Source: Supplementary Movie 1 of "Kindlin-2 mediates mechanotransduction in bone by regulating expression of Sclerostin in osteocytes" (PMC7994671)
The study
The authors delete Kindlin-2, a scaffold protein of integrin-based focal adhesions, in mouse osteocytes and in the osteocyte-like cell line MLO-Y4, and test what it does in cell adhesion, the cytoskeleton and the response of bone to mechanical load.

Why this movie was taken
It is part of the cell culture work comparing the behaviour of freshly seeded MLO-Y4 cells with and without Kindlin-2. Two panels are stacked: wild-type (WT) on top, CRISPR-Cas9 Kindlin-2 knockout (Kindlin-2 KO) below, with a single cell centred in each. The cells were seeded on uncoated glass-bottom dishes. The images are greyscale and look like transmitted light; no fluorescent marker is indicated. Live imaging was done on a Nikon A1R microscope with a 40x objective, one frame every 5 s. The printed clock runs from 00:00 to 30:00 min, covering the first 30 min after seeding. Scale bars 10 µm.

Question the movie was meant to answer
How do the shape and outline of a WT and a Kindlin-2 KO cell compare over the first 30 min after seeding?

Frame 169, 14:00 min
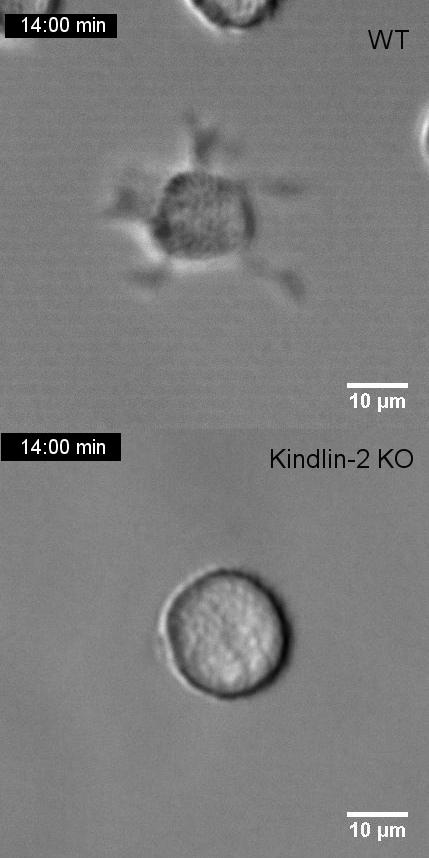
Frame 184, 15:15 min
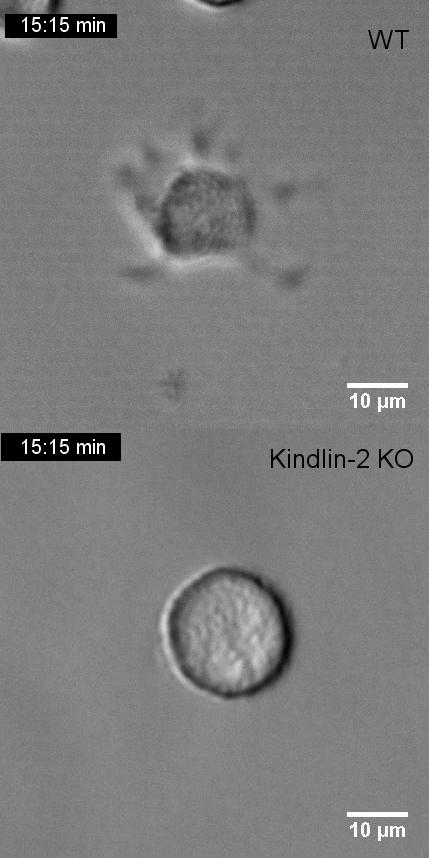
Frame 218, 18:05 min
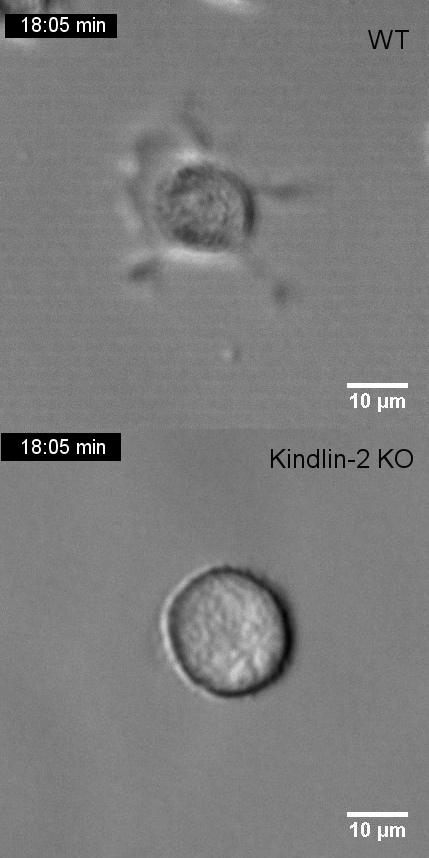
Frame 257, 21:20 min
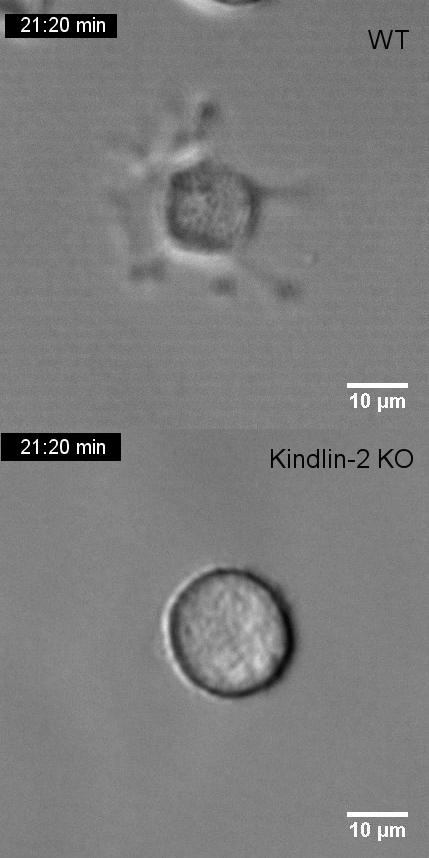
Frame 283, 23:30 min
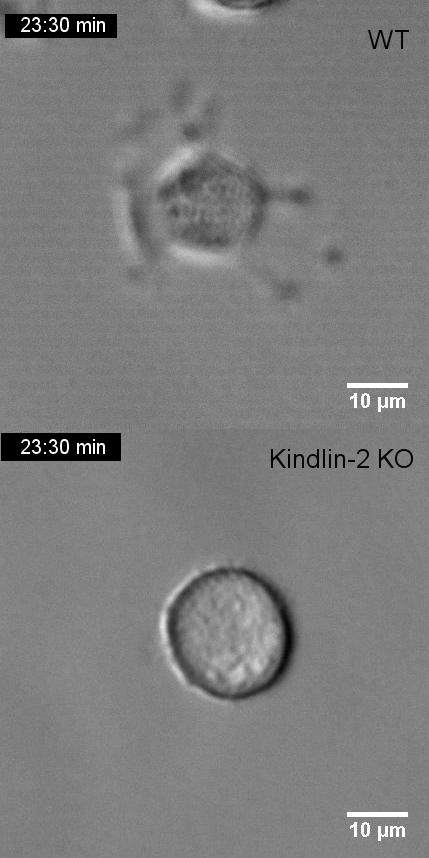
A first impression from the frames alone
Each collapse on one flank may be followed by tip compaction in processes on the other side. Seen: the fan opposite the first sheet folds back between 14:00 and 14:40. At 14:30 the main process has a dark, compact tip, and by 15:15 its neighbour carries a compact bead. After the second sheet collapses (22:45-23:10), the neighbour again shows a compact bead at 23:30, and from 24:30 its shaft stays thicker, with a cone-shaped base by about 27:45. The notes describe these events separately and do not link them. Inference: losing a sheet could release tension, or free actin and membrane, which is then felt at the opposite tips; protrusions would compete through a shared pool or mechanical network. Chance is a serious alternative, because there are only two collapses and tips also compact at other times.

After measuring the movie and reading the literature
Sheet collapses and tip beads: link not shown
In one spreading bone-type cell, one process darkened at its tip after both of two large sheet collapses on the other side, but a second process followed neither, tips also darkened without a collapse, and the match is about what luck could give.

The claim needs many wild-type cells; there is one, with two large collapses, so it cannot be settled here. What can be counted goes against a general rule: after the collapses the neighbour process compacts 2 of 2 times, the main process 0 of 2, and the lower-left and top processes 0 of 2 each.

A freshly seeded MLO-Y4 cell puts out sheets and thin processes. The left sheet peaks and folds back at frames 173-177 and 275-283, and dark compact tips appear on the right. These events are seen. A causal link, tension, actin or membrane flow are untested.

The neighbour's tip crosses its noise threshold 15-30 s after both peaks, with maxima at about 85 and 35 s. The main process does not fit. Its dark tip at 14:30 was already forming at frames 167-170, before the left flank peaked, and nothing new followed the second collapse. Dating the first collapse from 14:00 makes the main tip's first rise count, but the second still fails.

Tips also compact at other times: the main tip at 150-160 and 230-242, the neighbour at 289-304. A third left-flank loss, at 307, gave no neighbour response. Yet two of the neighbour's three largest rises do follow a collapse. A paired test keeping the event spacing gave p = 0.03-0.08 for the neighbour and 0.47-0.77 for the main tip, uncorrected for choices made after viewing. Power was low: planted responses were mostly missed, so coupling in the neighbour is not excluded.

The later 'thicker shaft' is a darkening at constant width that began before the second collapse. In unlabelled transmitted light, dark may mean thicker, lifted or tilted (inference).

Best explanation: independent, irregular ruffling and lifting of tips on uncoated glass, with chance alignment (about 65%, inference). Body movement and true coupling are each about 15%, artefact about 5%. The source paper says only that WT protrudes and KO does not, and prints this cell at 0, 10, 20 and 30 min; its reporting summary adds nothing on live imaging. Long-range competition between protrusions through membrane tension is established in other cells (nearest PMC4900667; also), and local protrusion-retraction cycles are ordinary in spreading. What would be new is only the spontaneous, opposite-side form in this cell type, and that rests on two events in one process.

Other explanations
1. Long-range coupling (tension drop or freed actin or membrane) acting on the neighbour only: about 15%. For: 2 of 2 matches with similar threshold delay. Against: three other processes 0 of 2 each, 2 of 3 with the third loss, times to maximum 85 and 35 s, no tension or actin readout.

2. Body movement as the flank lets go, tugging or lifting the tip: about 15%. For: body rearrangement at 276-280 and a registration shift of about 2 px per 4 frames (about 0.3 um) at 283-286. Against: shift at collapse 1 is at most 0.4 px, and the large shift follows the second bead.

3. Focus change, frame defect or debris: about 5%. Against: stable sharpness, no duplicates, other tips do not change together. A drifting particle crosses the main process near 264-272 and can contaminate the main trace, so the main tip's second null is slightly weakened; it stays below the neighbour ROI.

4. A shared whole-cell timer: counted within the 65% as unproven. Against: no common period in the traces (about 70-190 s, differing by process).

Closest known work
Nearest: PMC4900667 (opened by passage). In neutrophils protrusion raises membrane tension, which inhibits actin assembly at a distance; lowering tension activates assembly everywhere. Same: competition between distant protrusions. Differs: measured tension, neutrophils, competing fronts, no tip compaction. Left as new if true: a spontaneous collapse followed by compaction of one opposite process in an osteocyte-like cell, seen twice.

PMC13279283 (opened by passage): optogenetic Rac protrusion activates Rho at the opposite side through tension; Rho contractility triggers distal Rac. Same: opposite sides coupled. Differs: controlled stimulation and biosensors.

PMC4167701 (opened by passage): spreading fibroblasts show local lamellipodial cycles (38 s out, 28 s back) and nearby filopodial adhesions mature. Same: cycling edges in early spreading. Differs: local, not opposite.

PMC3914813 (opened by passage): model of transient lamellipodia from noise-driven local excitability. Supports irregular uncoupled events.

PMC4749545 (abstract opening only): kindlin-deficient fibroblasts fail to initiate spreading; fits the inert KO panel.

No paper found on opposite-side tip compaction in osteocytes in 10 searches.

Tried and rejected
- First neighbour ROI included the advancing body edge after frame 235; replaced by a tip-only ROI.
- A regular 40-50 s tip oscillation suggested by the kymograph was not supported by autocorrelation.
- Cross-correlation of flank loss with tip change: neighbour r = 0.31 at lag 12 frames, p = 0.17 (0.09 in a 0-12 frame window); main p = 0.23 (0.75). Set aside because the planted-signal control failed.
- Radius of gyration as compactness was spoilt by fragments and debris.
- KO panel as control: no sheets or processes, useful only for background noise.
- Top process as a fourth test of the rule: no rise after either collapse.

